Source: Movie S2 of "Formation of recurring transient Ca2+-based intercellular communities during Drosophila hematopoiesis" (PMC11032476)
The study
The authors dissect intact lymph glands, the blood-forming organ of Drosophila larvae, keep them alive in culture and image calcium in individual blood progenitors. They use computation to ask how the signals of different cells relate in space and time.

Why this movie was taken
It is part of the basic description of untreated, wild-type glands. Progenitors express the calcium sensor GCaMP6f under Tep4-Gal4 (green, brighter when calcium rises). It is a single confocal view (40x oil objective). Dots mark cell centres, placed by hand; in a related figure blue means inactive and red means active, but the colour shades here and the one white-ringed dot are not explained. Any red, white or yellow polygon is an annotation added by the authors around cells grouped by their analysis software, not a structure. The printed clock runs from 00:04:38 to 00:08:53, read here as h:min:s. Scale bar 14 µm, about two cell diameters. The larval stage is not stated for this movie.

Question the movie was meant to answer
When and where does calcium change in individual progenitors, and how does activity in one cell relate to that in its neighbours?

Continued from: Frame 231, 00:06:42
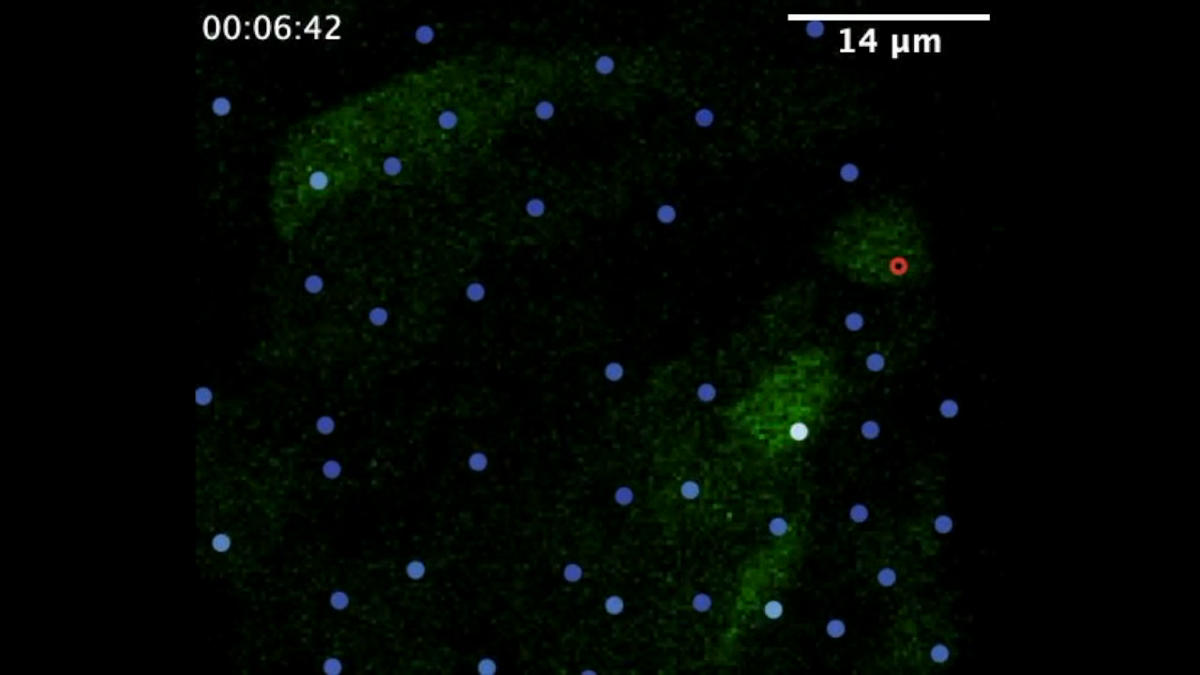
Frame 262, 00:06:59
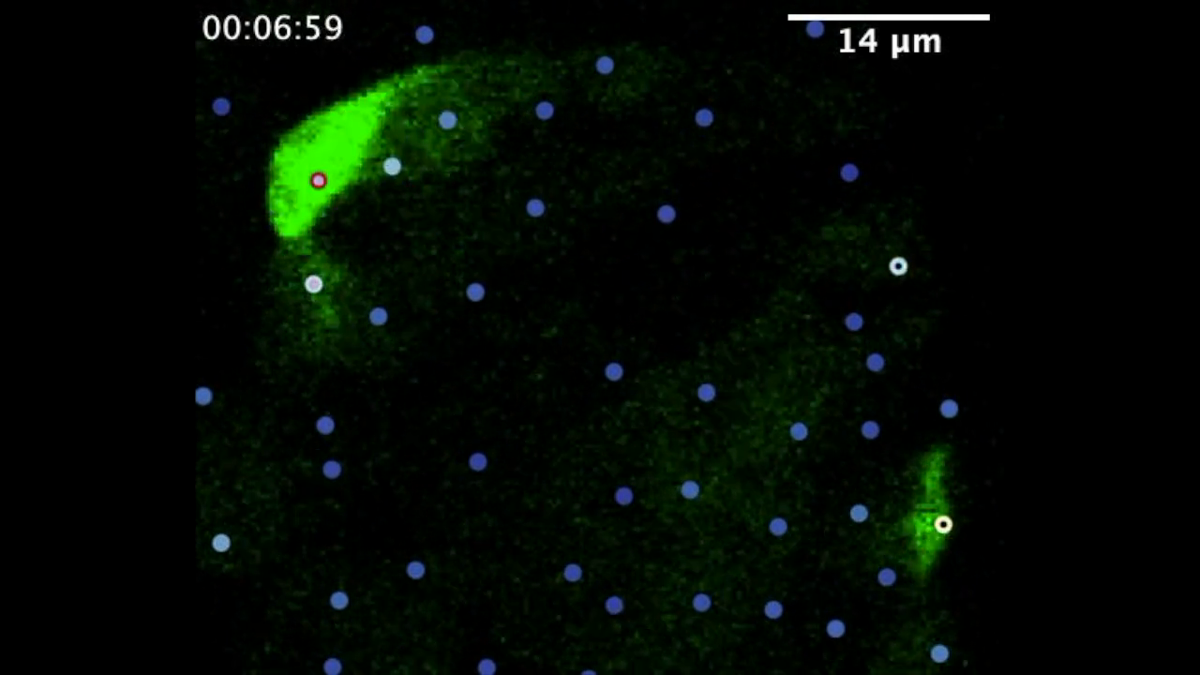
The progenitor at the outer end of the marginal band fires the brightest spike so far, just after a neighbour about 7 µm away peaks. At 00:06:54 both were barely above rest. By 00:06:56 the neighbour has reached its peak and is bright up to their contact, while the band cell is only modestly raised, at about twice its resting glow. By 00:06:59 the band cell is intensely bright across its outline and the neighbour is already fading. This is a strong candidate for a relay: a modest rise next door could pass IP3 or calcium through gap junctions and set off regenerative ER release. Because both cells start to rise together and only their peaks differ by one image interval, a shared trigger remains possible. The full spike stops sharply within the band, again showing separate cells; high sensor expression may exaggerate its size, and the display is clipped near its peak.

The slight brightening seen here at 00:06:42 had subsided by 00:06:52, so it was not this spike's onset.

A slender progenitor at the lower gland edge fired separately, rising steeply between 00:06:49 and 00:06:52 and now dimming. The deeper cluster's first cell has returned to near baseline, and the other edge cell had fallen almost to background by 00:06:54.

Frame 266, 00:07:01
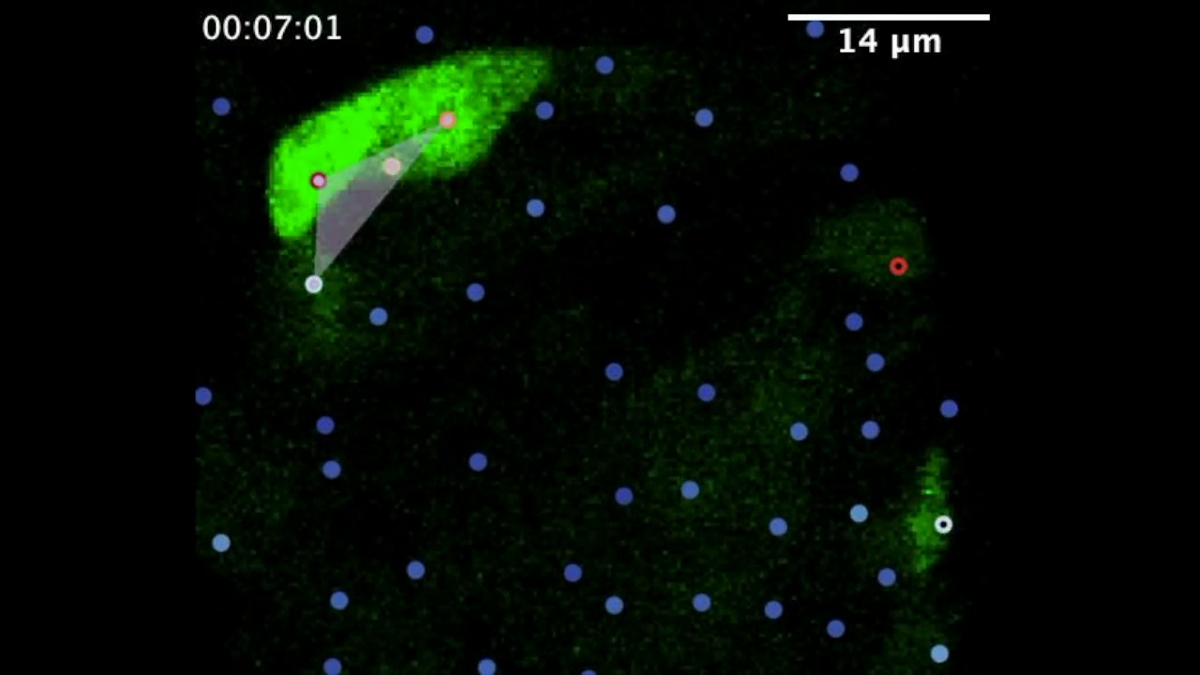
The spike now appears to pass to the next progenitor along the marginal band. This cell, about 10 µm from the first band cell centre to centre, was near its usual faint glow at 00:06:59. By 00:07:01, the next image, GCaMP6f is bright across its whole outline, while the first cell stays high. The sharp border seen at 00:06:59 was therefore only a pause. The sequence of modest rise, strong spike, then second spike within seconds strengthens the case for a relay: IP3 or calcium could cross gap junctions and trigger fresh ER release in each cell. The full-strength response argues against passive leakage, though a shared trigger remains possible. Marked cells beyond stay quiet. The marker between the two spiking cells also lightens, but probably picks up their signal.

Near the opposite gland edge, the progenitor that rose at 00:06:42 now rises again, across the same outline and nearly as strongly, about 20 seconds after its first rise and before that had fully cleared. It is too far away for a visible relay, and its repeat suggests a cell with its own repeated release. The slender edge cell keeps clearing calcium.

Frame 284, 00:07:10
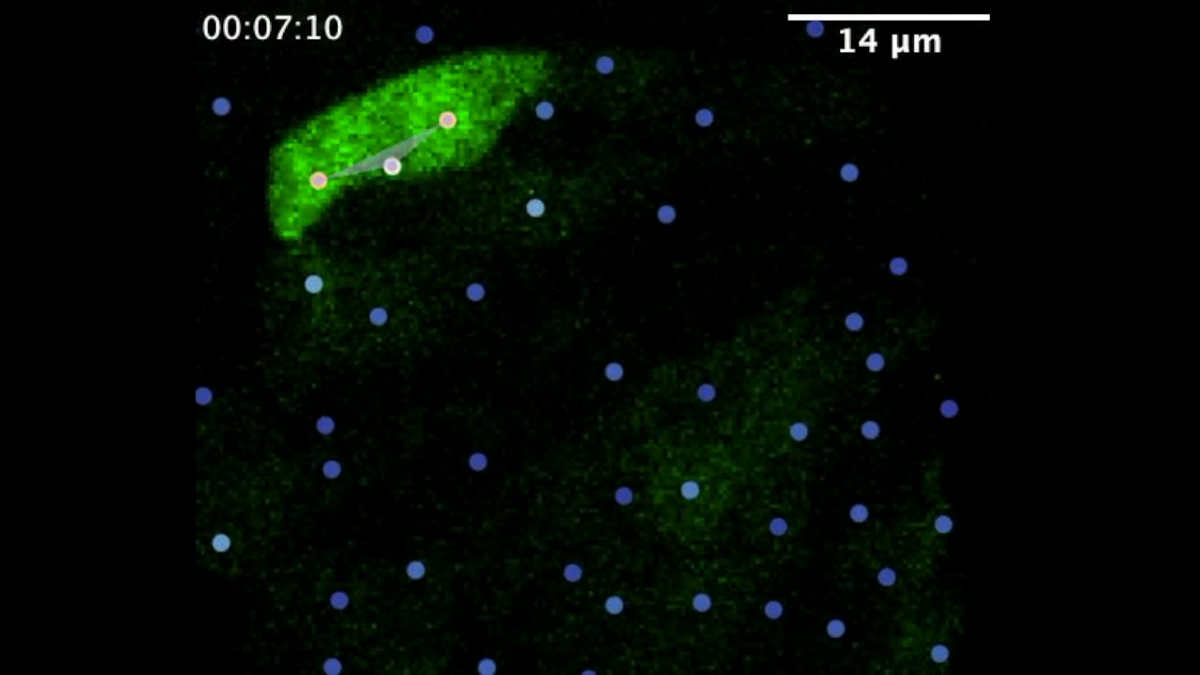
The two marginal band progenitors reach a shared high-calcium state and begin recovering almost in step. The second cell catches up with the first by 00:07:03, and both then lose GCaMP6f signal from about 00:07:06, though they are still bright. Pumps are probably starting to outpace release or entry. Unlike the deeper cluster, where a step in brightness persisted between partners, these cells keep similar levels across their contact. Stronger gap-junction coupling could even out their calcium, but matched pumping, or the display clipping near the peak, could give the same look.

The neighbour that peaked first had fallen to roughly a third of its peak by 00:07:06 and lingers there through 00:07:10, while the band pair stays far brighter. It probably supplied at most a trigger, not a lasting drive. No further cell has clearly fired; a marker about 9 µm inward lightens at 00:07:10 with barely any sensor signal, too little to call a relay.

The repeat rise of the edge progenitor ended by about 00:07:08 without becoming a full spike, suggesting release too small to become regenerative. The slender edge cell has nearly cleared its calcium.

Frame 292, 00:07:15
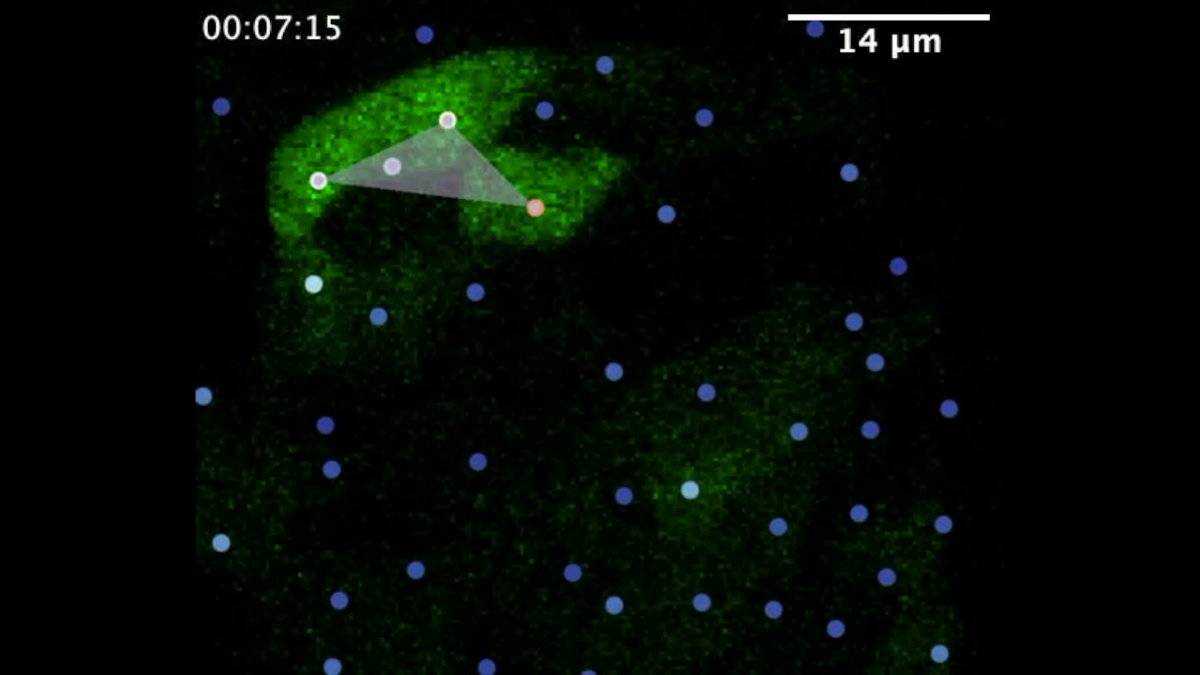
The activity now appears to leave the marginal band and move inward, as a third progenitor fires while the band pair recovers. This is the cell about 9 µm inward whose marker had lightened at 00:07:10, so that slight change, which I treated as too little, was probably its onset. GCaMP6f was faint across the cell at 00:07:13 and clearly bright by 00:07:15, the same slow foot and steep rise that suggest regenerative ER release.

It follows the second band cell by about 14 seconds, against two seconds within the band. IP3 building up slowly through weaker coupling could explain this, but so could a shared or independent trigger. A closer neighbour, about 7 µm from the second band cell, stays quiet, so the response is again selective.

The band pair keeps dimming in step, which fits coupled or similar clearance. The progenitor next to the outer band cell, the one that peaked first, is rising weakly again. In the deeper patch, the partner cell that spiked at 00:06:09 also glows weakly, about half above its resting level and with a lighter marker. It is too far from the row for a visible link.

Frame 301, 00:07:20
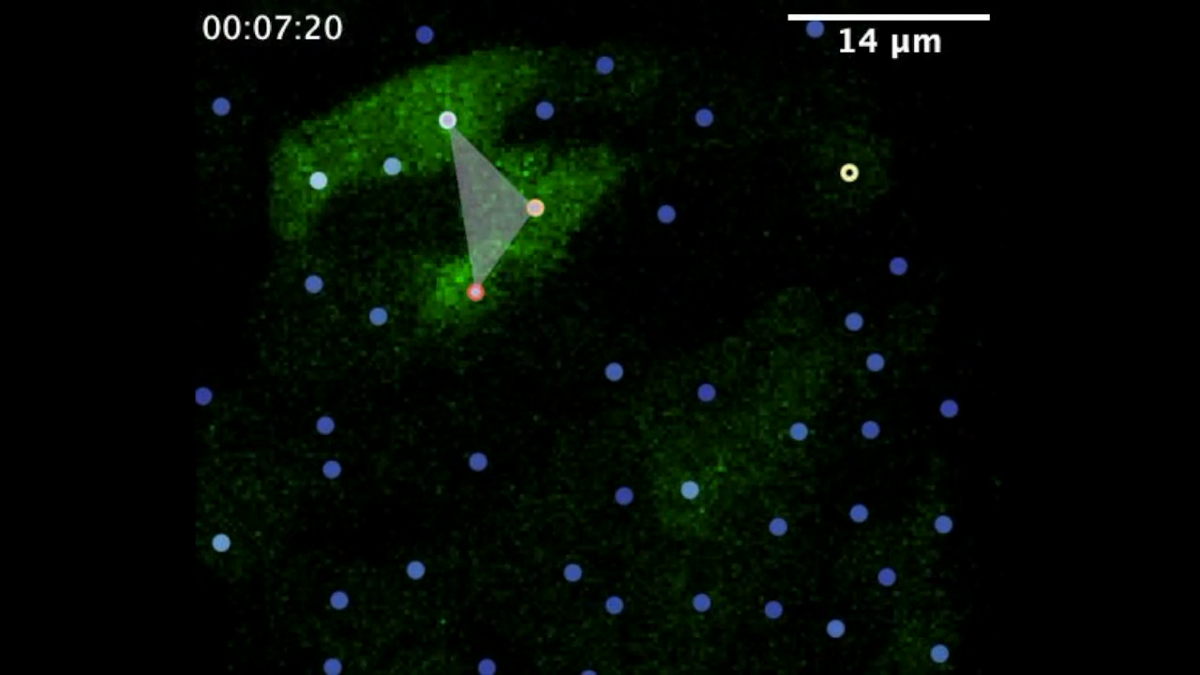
The activity takes another step inward as a fourth progenitor fires, about 7 µm from the third. GCaMP6f is near background there at 00:07:15 and bright by 00:07:17, with signal continuous along their contact, though the authors' polygon overlies part of it. The lag of one image interval, about two seconds, matches that within the band, and no slow foot is resolved. This is what a strong trigger of IP3 or calcium through gap junctions, followed by fresh ER release, could look like, although a shared trigger is still possible. The cells firing in turn now form a curved row, while other marked neighbours stay quiet, so any coupling is selective.

Recovery also broadly follows the firing order: the band pair keeps clearing and the third cell dims by 00:07:20. The progenitor beside the outer band cell lost its weak second rise without spiking.

Near the opposite edge, a ringed progenitor rises faintly from 00:07:17. It is the one that rose as the movie began, not the edge cell that rose twice around 00:06:42 and 00:07:01, which stays dark. It lies over 20 µm from the row with quiet cells between, so it probably fires independently.

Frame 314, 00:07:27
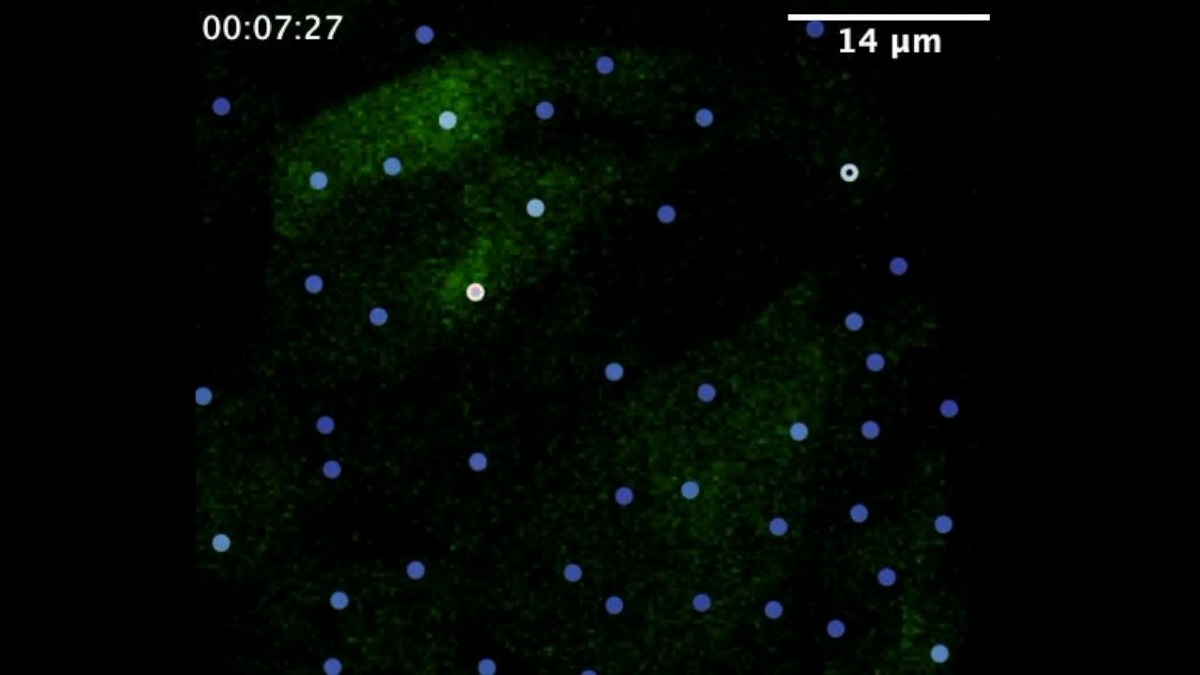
The row of firing progenitors now recovers, and the activity stops at the fourth cell. A marked neighbour about 7 µm beyond it shows no GCaMP6f rise, so the trigger may have become too weak to start regenerative release there, or that cell may be poorly coupled or less excitable. A continuation outside the focal plane would be missed.

Measured against each cell's own spike and resting level, recovery follows the firing order. By 00:07:27 the outer band cell has lost over 90% of its rise and the second band cell more than 85%. The third cell keeps roughly a fifth, and the fourth about half. The band looks brighter than the third cell mainly because it rests at a higher glow. The two band cells had lost half their rise about 10 to 14 seconds after firing, the inner two by about 8 to 9 seconds, so the cells clear at broadly similar rates and the order of recovery mostly reflects the order of firing. The outer band cell runs slightly ahead of its partner, which weakens the case for coupling evening out their calcium.

The strip at the contact between the third and fourth cells outlasts the third cell's signal, so it probably belongs mostly to the fourth. The ringed cell's weak rise is also ending.

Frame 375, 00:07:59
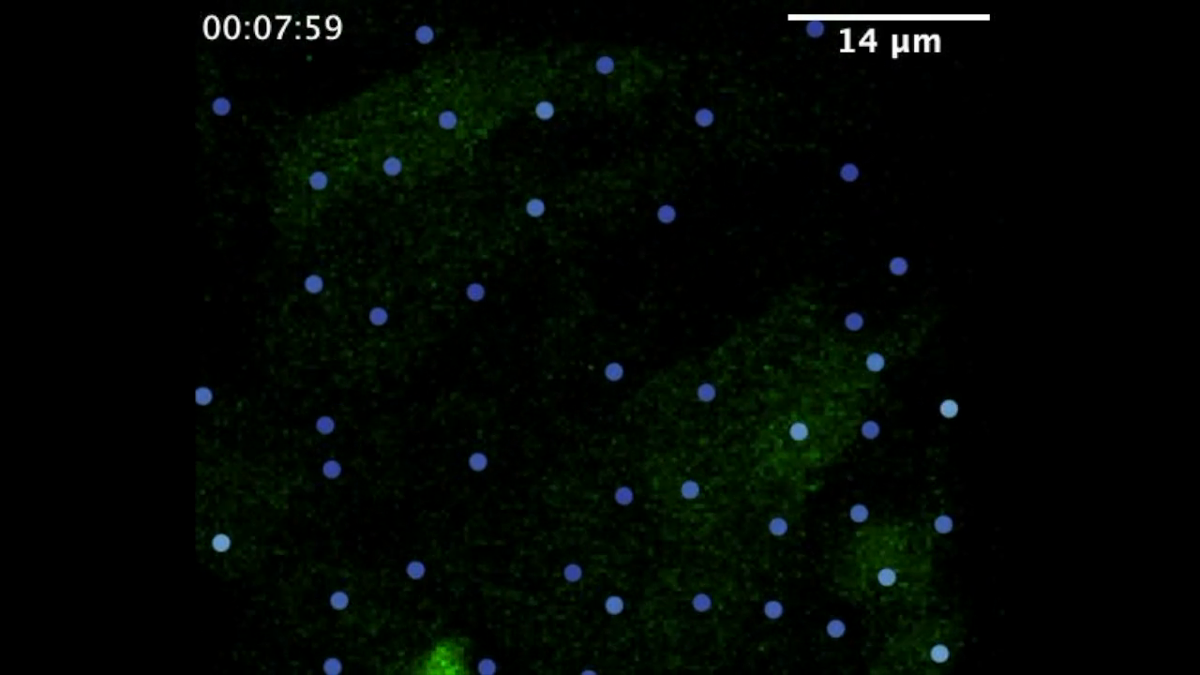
The band-and-inward row finishes clearing its calcium by about 00:07:36 and the gland stays quiet for over 10 seconds, until an unmarked cell at the lower limit of the view rises from about 00:07:50 and peaks at 00:07:55. It is still high at 00:07:59, over 20 µm from the row, so independent firing or a trigger from tissue out of view is likelier than a delayed relay.

From 00:07:57 GCaMP6f has also risen moderately across one progenitor at the lower gland edge, with the same outline as the cell that fired first at 00:05:23. It refilled its ER stores enough to become excitable again within about two and a half minutes. Its outermost neighbour keeps only its steady faint glow. In the deeper patch, the narrow flank cell that rose at 00:05:51 brightens slightly, too little to call a spike, while the larger cell beside it, which gave the full spike then, stays at rest.

The band keeps its faint glow, supporting steady baseline calcium or sensor level.

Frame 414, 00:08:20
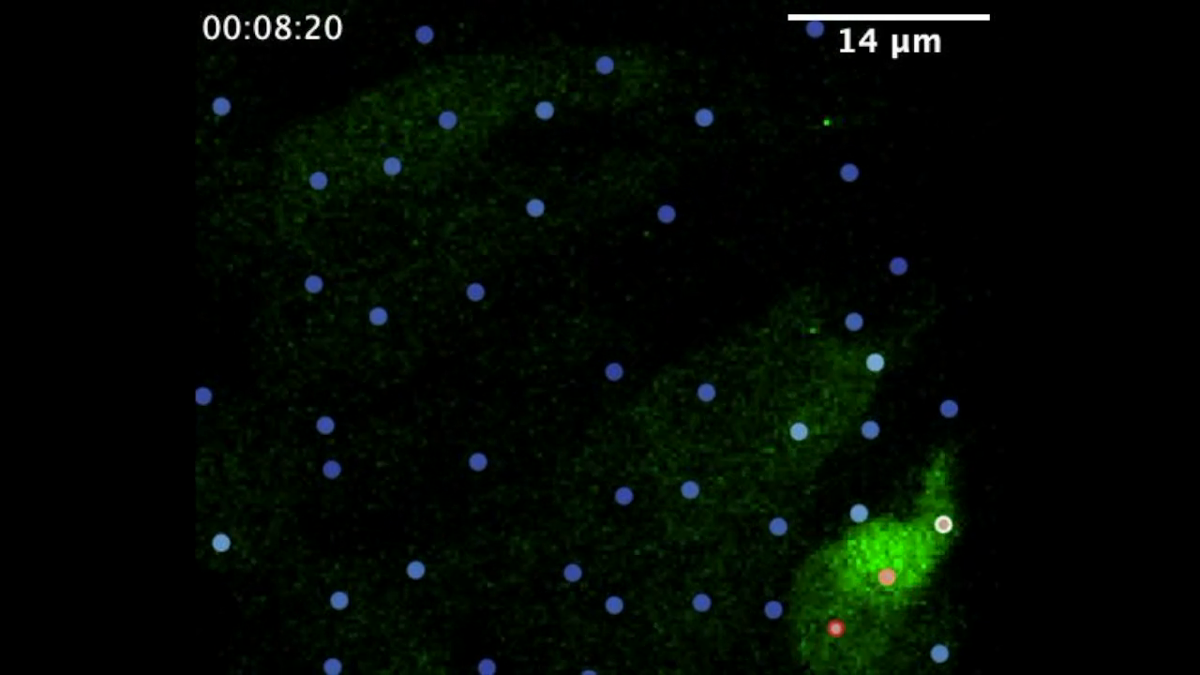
The progenitor that spiked at 00:05:23 now fires twice in quick succession, and activity involves the cells on both sides of it. It is clearly bright at 00:08:06, when the slender edge cell about 5 µm away begins to rise. That neighbour peaks near 00:08:09 as the first cell dims, then weakens; the first cell fires again, more strongly, by 00:08:16. By 00:08:20 the slender cell has brightened again, and a third progenitor about 5 µm away on the opposite side has risen across its outline. This third cell also rose weakly beside the first cell at 00:05:20.

This order fits IP3 or calcium moving both ways through gap junctions, although each cell's own oscillation or a shared trigger remains possible. Refiring after about 10 seconds suggests that the first release left ER calcium to spare. The outermost neighbour shows no response, so contact with the active group is not enough.

In the deeper patch, the flank cell completed its rise at 00:08:02, to about the level it reached at 00:05:51, and then faded. The larger cell beside it stayed at rest this time, so the same rise in one cell does not always bring its neighbour to fire. Any coupling between them may be too weak, or the neighbour less excitable now.

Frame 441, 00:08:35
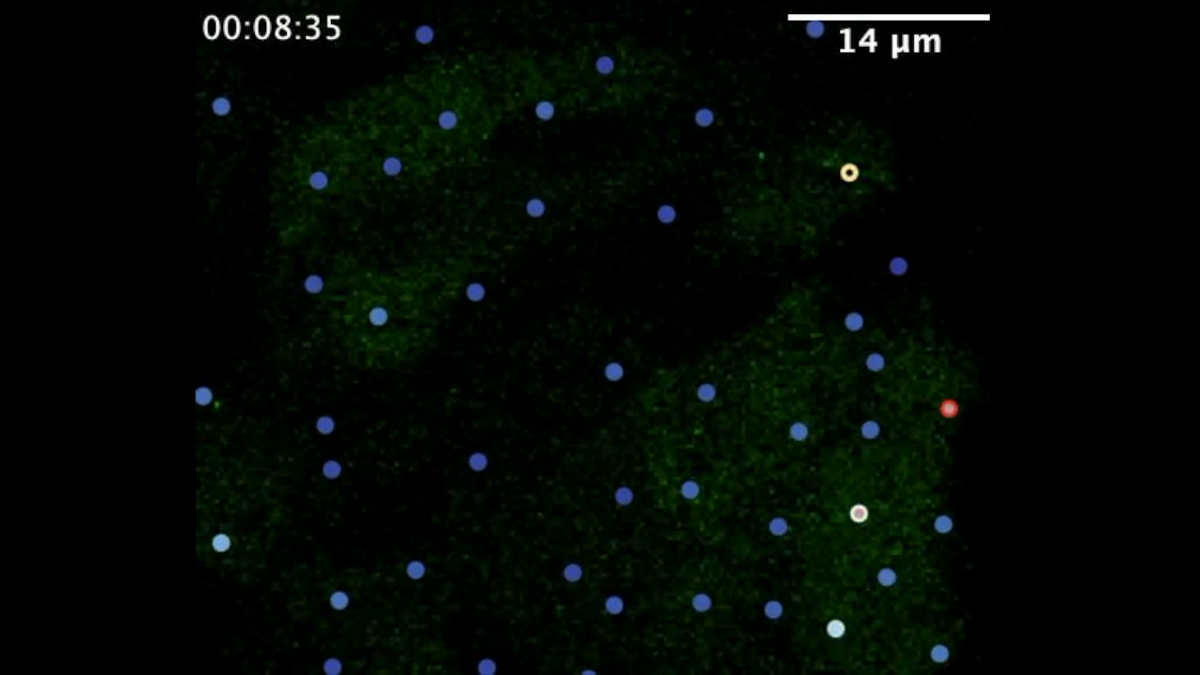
The cluster at the lower gland edge clears its calcium while one more neighbour joins it. The slender cell fades by 00:08:25, and the twice-firing cell dims from about 00:08:23. A marked progenitor about 5 µm away then jumps, between 00:08:25 and 00:08:27, from near background to a moderate rise filling its outline. It is the cell that rose weakly as the third member of the deeper cluster at 00:06:19, so it can join activity on either side. It starts as its neighbour is already declining, which fits IP3 or calcium having crossed gap junctions earlier, though a shared trigger could do the same. As before, the rise stays well below its neighbour's spike; it peaked at 00:08:30 and has fallen to about half by 00:08:35. That suggests limited ER release or lower sensor expression in this cell. The authors' polygon groups it with two earlier responders, but does not prove transfer.

Some 10 µm farther along the edge, another marker turns fully active at 00:08:35 with only faint GCaMP6f, possibly a next step.

Over 20 µm away, an unmarked cell rises weakly by 00:08:30 and an adjoining ringed progenitor by 00:08:35, a separate candidate pair. The ringed one is the cell that rose as the movie began and again at 00:07:20. A progenitor inward of the marginal band also brightens faintly from 00:08:32, probably independently.

